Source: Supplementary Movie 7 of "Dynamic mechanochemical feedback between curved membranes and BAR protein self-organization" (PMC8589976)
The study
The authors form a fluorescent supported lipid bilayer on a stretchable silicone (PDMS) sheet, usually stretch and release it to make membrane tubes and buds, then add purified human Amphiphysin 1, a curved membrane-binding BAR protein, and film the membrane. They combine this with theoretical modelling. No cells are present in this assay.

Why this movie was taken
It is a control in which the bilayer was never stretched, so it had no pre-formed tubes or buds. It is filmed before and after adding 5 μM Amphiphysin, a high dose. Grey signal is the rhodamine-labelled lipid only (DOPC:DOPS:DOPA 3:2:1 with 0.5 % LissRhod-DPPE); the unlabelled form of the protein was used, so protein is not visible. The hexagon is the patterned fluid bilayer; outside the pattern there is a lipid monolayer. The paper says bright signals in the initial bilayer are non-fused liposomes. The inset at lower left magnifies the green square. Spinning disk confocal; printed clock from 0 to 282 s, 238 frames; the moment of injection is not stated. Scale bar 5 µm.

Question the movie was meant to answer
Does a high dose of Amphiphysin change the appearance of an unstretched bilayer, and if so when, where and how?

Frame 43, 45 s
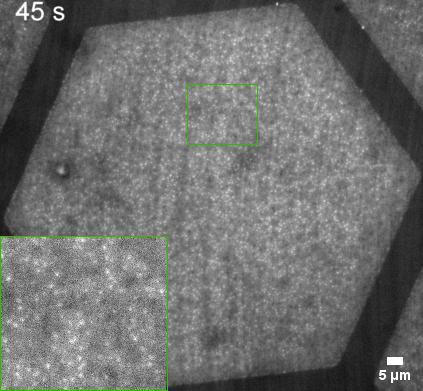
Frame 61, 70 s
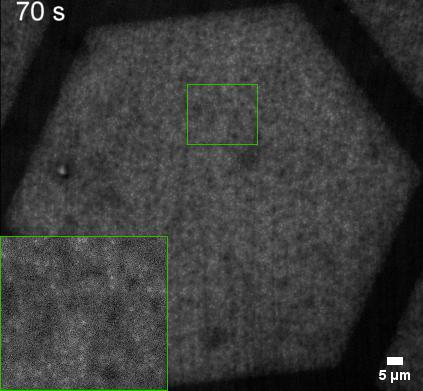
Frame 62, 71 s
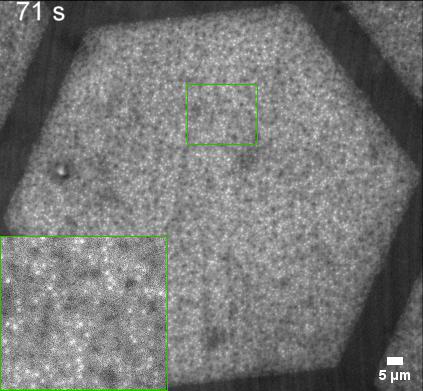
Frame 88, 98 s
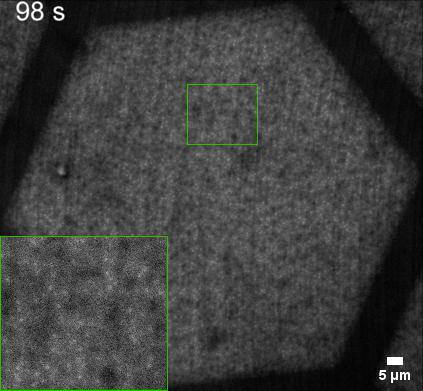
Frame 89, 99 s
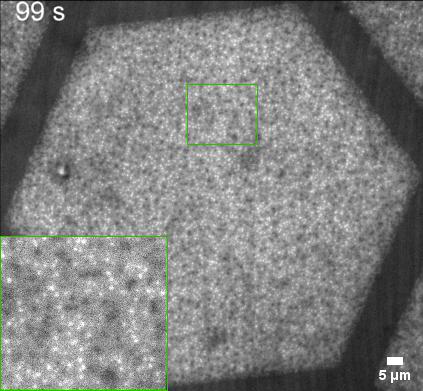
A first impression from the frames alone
The bilayer edge retreats and turns ragged, then stops, while interior puncta stay in place. Seen: the smooth edge becomes ragged. The notes measure the dark strip between hexagons widening from about 11 µm to 14 µm by about 120 s and then holding. Both facing edges move, so this is not drift, and puncta beside the edge are sharp, so focus alone does not explain it. The vacated band looks as dim as the monolayer gap. Inference: edge lipid is drawn inward or stripped by protein. The band could be left as bare substrate or as one leaflet, which nobody has distinguished here.

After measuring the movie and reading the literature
Bilayer rim fades in place after Amphiphysin
In one filmed field, after a high dose of the membrane-bending protein Amphiphysin, the outer few micrometres of membrane at all eight borders measured lost most of their lipid glow within about a minute, while the boundary itself stayed almost in place: the edge faded rather than pulled back.

What is missing comes first: nobody filmed a buffer-only injection on an unstretched bilayer, the 5 µM dose was filmed once, and its protein is invisible. What follows is a measured change with an untested cause.

When 5 µM Amphiphysin reaches the unstretched bilayer, its border changes as well as its interior. The first reader called this a retreat. At all eight borders measured the half-height contour does move inward, by 0.9-1.6 µm, and facing borders move in opposite directions while the interior stays registered. The dark strip widens by 2.3-2.8 µm, near the reader's figure. But the foot of the edge stays within about half a pixel on four borders and 1-1.8 px on the other four, while the 80% contour goes 6-11 px inward. Simulated ragged retreat and simulated moved ramps carry the foot 2-3 px inward; a fixed boundary with a fading rim reproduces the observed foot positions. Blur pushes the foot outward. Averaged profiles alone would not have settled this. The outer band keeps about 30% of interior signal, so it is not as dark as the gap, although one border is compatible with almost nothing left at the boundary itself. The fall has a time constant near 21 s and is mostly over by 70-90 s; saturated frames hide its onset.

Movie 6, at 0.25 µM with fluorescent protein, offers the only view of where protein goes. It outlines the rim on five of five measured borders, and rim lipid, not falling steadily before, drops by 0.13-0.18 afterwards. Three facts cut the other way: the protein rim is narrower than the dimming, protein in the gap ends brighter than in the interior, and three of four borders in stretched Movie 9 do not dim at 0.5 µM.

The best account is protein-driven loss of labelled lipid at the border, where packing may be disturbed. Displacement of dye by protein is the main rival. One leaflet, fine tearing or dye-poor bilayer could all leave a dim remnant.

The paper describes bright and dark spots, 'likely reflecting membrane tearing', and no clear reshaping at the lower dose. I found no remark on the border; Supplementary Fig. 2e,f was unavailable. The nearest result opened is edge erosion of supported patches by peptide Pep-1, with annexin-driven edge retraction next. This is a new case of a known kind, of modest interest because a template-free control may have a template at its border.

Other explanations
1. Dye displacement: labelled lipid excluded from a protein-rich rim, membrane intact. About 0.2. For: protein at rim, lipid/protein anticorrelation in Movie 6. Against: dimming is deeper than the protein rim (about 8 against 3 px). FRET to a protein dye cannot act in Movie 7 (unlabelled protein).

2. True retreat with a ragged front (first reader). About 0.1. For: half-height contour on 8 of 8; blurred moved step fits mean profiles about as well. Against: foot positions and row gradients on 8 of 8 differ from simulated retreat.

3. Loss of bright rim material only. About 0.05. For: the bright rim disappears. Against: signal falls far below interior, out to about 10 px.

4. Focus, drift or display scaling. About 0.03. Blur moves the foot outward; registration and gap subtraction were applied; camera offset and display curve are unknown.

5. Injection flow, osmotic or substrate effect without protein. About 0.04, not testable without buffer-only injection. Movie 6 timing argues for protein, but injection and protein arrive together.

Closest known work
Nearest: PMC12735085 (opened by keyword). Peptide Pep-1 attacks boundaries of supported bilayer patches, with edge erosion and detergent-like loss while much of the interior stays (AFM). Same: boundary-first loss. Differs: small peptide, zwitterionic patches on mica, edges fragment. It cites similar edge destabilisation by PG-1.
PMC6037701 (opened by keyword): annexins on free-edged anionic patches cause rolling and folding, and edges retract as material is drawn into interior blebs. Differs: edges really move, on a second bilayer that allows sliding.
PMC11799418 (opened by keyword): N-BAR endophilin B1 amphipathic motifs sit at or near the bicelle edge. Differs: nanometre scale, no rim loss.
PMC8147626 (opened by keyword): F-BAR FBP17 assembly on supported bilayer; no rim loss in passages read.
Left as new: micrometre-deep, graded rim fading with the boundary retained, under an N-BAR protein on a patterned bilayer (1 strong movie, 1 weak). Other hits seen as abstracts only.

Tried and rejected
Uniform contraction or drift; defocus (blurred pre frames); sharp moved edge (best sharp fit stays at -0.3 to 0.9 px); bleaching in Movie 6 (slopes before and after protein). First fits in a check discarded: the optimiser stuck at x0 = 4. Mean-profile fits do not separate the models. Texture contrast was too focus-dependent to time puncta against rim. Movie 3 and 4 borders were not drift-corrected. Movie 5 edges too complex. One Movie 6 border had no fit, and the protein-width and onset values for its SEout border were unusable.

